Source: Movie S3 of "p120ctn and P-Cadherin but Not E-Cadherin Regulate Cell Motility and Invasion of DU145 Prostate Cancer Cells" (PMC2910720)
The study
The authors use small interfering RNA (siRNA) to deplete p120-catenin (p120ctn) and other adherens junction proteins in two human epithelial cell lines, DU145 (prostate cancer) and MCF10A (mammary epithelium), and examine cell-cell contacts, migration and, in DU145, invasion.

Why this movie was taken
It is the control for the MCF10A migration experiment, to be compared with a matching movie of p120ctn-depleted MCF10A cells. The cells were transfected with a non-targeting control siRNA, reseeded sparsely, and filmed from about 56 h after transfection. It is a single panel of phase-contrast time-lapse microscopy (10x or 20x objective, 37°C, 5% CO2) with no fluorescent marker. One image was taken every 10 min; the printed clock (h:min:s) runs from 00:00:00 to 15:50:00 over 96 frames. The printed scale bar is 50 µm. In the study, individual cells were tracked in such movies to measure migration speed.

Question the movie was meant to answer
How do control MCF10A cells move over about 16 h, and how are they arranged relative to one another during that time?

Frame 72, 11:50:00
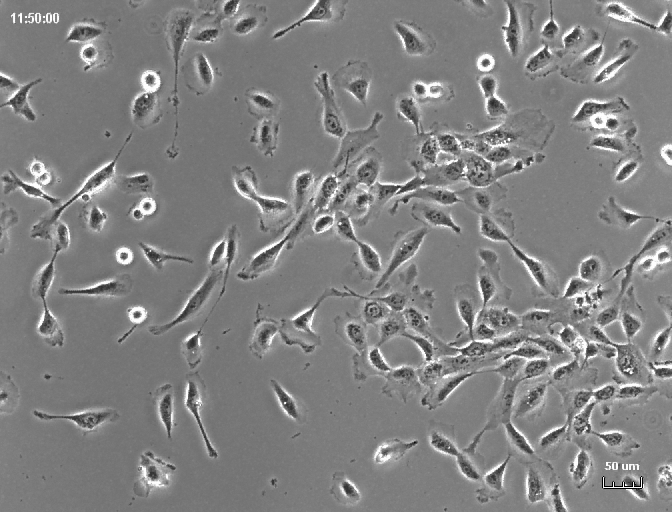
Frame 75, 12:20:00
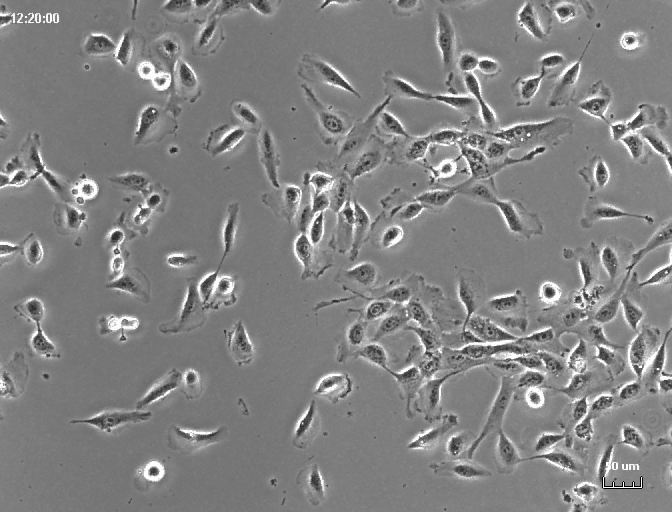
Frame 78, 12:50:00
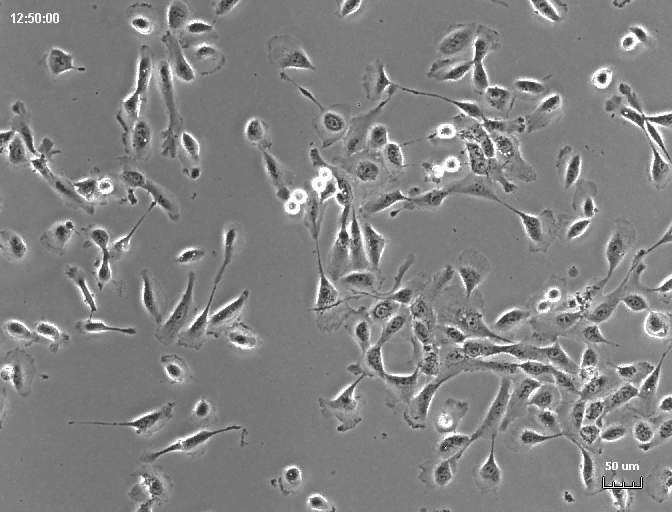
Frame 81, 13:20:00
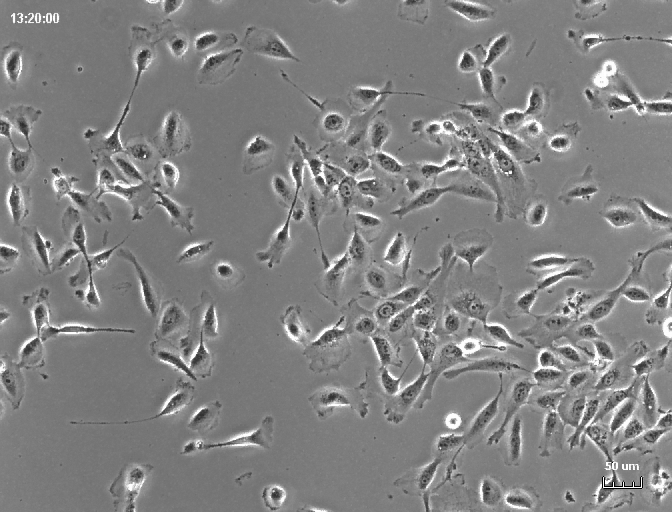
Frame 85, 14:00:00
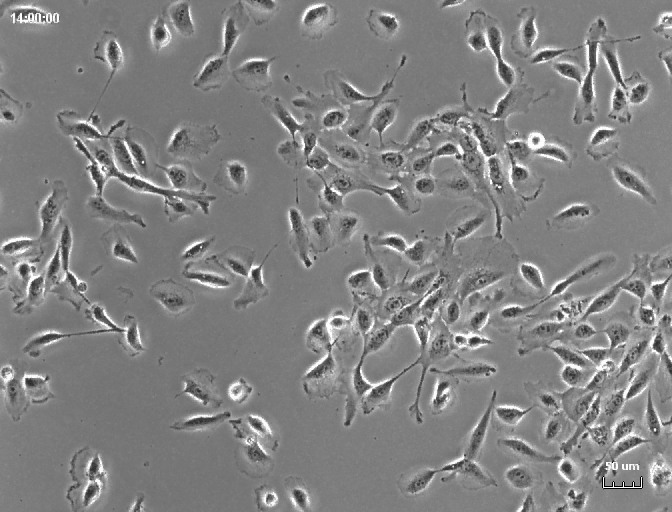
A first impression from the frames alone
A smooth-edged hole nucleates inside the patch, grows and tears through its rim. Seen: a rounded opening at 11:40, narrowed rim cells with concave edges by 14:00, then sequential loss of taut processes by 14:20 and 14:40. Inference: this resembles dewetting or fracture of a contractile cell sheet, where local tension exceeds adhesion, and it happens in a control layer expected to be cohesive. Outward crawling of rim cells is the alternative.

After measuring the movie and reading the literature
A hole opens between cells, then breaks
In one loose patch of control breast cells a round gap opened between neighbours, was partly covered again by thin cell edges, reopened, and lost its outer side as two rim cells moved off trailing long tails that let go one after the other; what drove it was not tested.

First, what cannot be decided: whether tension or crawling opened the hole. That needs cutting, force measurement, a myosin inhibitor or imaging in seconds. None is available, and this is one event.

The event is real. At frame 69 the left end of the lower patch is closed; at frame 70 (11:30) a small pore lies between four cells, and by frame 73 it is a round opening with smooth concave rims. The field does not shift in frames 69-89, though it jumps 62 px between 89 and 90.

It does not grow steadily. Bare area rises from 53 to 751 px at frame 73, falls to 139 at frame 81 and rises to 1436 at frame 86, with the same course at three thresholds. During the fall, ruffling cell edges reach into the hole. The first bottom cell loses its right-hand contact, leaving a fine strand, and another cell takes its place. The hole whose rim tears is thus not simply the first one enlarged.

The break follows the times the reader gave: one tail is free at 14:20, the other at 14:40. Both detaching cells bear broad lamellae facing away from the hole. Over frames 84-86 they move 1.2 and 1.5 µm/min, a normal speed for control MCF10A cells in the paper's plot. The two cells opposite retreat at 0.5 and 0.7 µm/min, so the opening is lopsided but two-sided; this goes against a purely outward-crawling account. The recoil test fails for want of data: the tracker lost both cells around release, and only one release could be followed, without a forward jump.

I favour contact loss among motile cells with rim tension helping, most plausibly in the first 30 min. Fracture or dewetting of the patch is not excluded, least of all for that phase.

The contrast with a cohesive control is weak. A fixed control MCF10A field in the paper has rounded gaps among contacting cells, and the 16 h still of this movie has a cell-free arc. The text passages read do not discuss gaps.

Neither other movie opened shows the full sequence. In a DU145 control colony an existing pore enlarged beside a dividing cell and was covered again. One of three flagged cases in p120ctn-depleted MCF10A was followed, and it was open ground; that movie is sparser, so frequency cannot be compared.

Contractile holes with tearing strands, and holes that grow, shrink and return in a model layer, are already described. What remains is one further example, of low interest.

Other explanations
1. Tension-driven opening (dewetting or fracture of a contractile patch), about 25%. For: round start, concave rim, slowing first phase, two-sided separation, taut tails. Against: the area is not monotonic, ruffles re-cover the hole, rim cells are swapped, the outward pair moves about twice as fast and bears lamellae, and no forward jump in the 1 release that could be followed. Not excluded for f70-73.
2. Contraction or rounding of one rim cell opens the pore, about 8%. For: rim cells darken and thin at f71-73; in S1 a pore enlarges beside a rim cell rounding to divide. Against: no rounding rim cell is seen here at onset.
3. Artefact of thin lamellae or thresholding, about 2%. Very thin lamellae limit the area values at f74-83, but the course holds at three thresholds and there is no shift.

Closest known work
Nearest, opened: PMC10008632 (passages). Smooth muscle sheets open contractility-induced holes, modelled as brittle viscoelastic fracture then dewetting, and cells spanning the hole tear off. Same: a hole in a cell layer, strands that tear. Differs: dense contractile layer, peak about 150 µm/h, retraction into clusters; here a sparse patch whose hole is partly re-covered. It cites Douezan and Brochard-Wyart 2012, not opened.
PMC13469578 (passages): model of monolayer holes that grow, shrink, annihilate and re-nucleate; high friction suppresses them; cites MDCK holes on soft gels. Same: non-monotonic hole. Differs: confluent and simulated.
PMC5569970 (passages): MCF10A islands; single cells EMT-like, groups epithelial; its controls form circular cohesive islands. Background only.
PMC5379206 (abstract in search only): HGF scattering by pulling neighbours apart. Similar idea, MDCK.
Left as new: only that one such event occurs in a sparse control MCF10A patch.

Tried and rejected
Hole counts: a strict rule gave 2 tracks in S3 (this hole and an arch) and 0 in S4; a looser rule gave 17 in S3, 3 in S4, 6 in S1. Thumbnails show most are ground fenced in by processes, and several in S1 are flat colony interior; cell cover also differs (mean 0.41, 0.31, 0.22). No frequency claim is made. Of 17 S3 tracks, 4 were examined as sequences: this one, two of ground enclosed by arriving cells, and one small gap among neighbours of recently divided cells. Of 3 in S4, 1 was examined as a sequence (open ground between loose cells). Withdrawn after a check: my earlier statement that the opposite rim hardly moves, and the claim of no forward jump for both released cells. Rim curvature was not measured because the phase halo hides the edge.

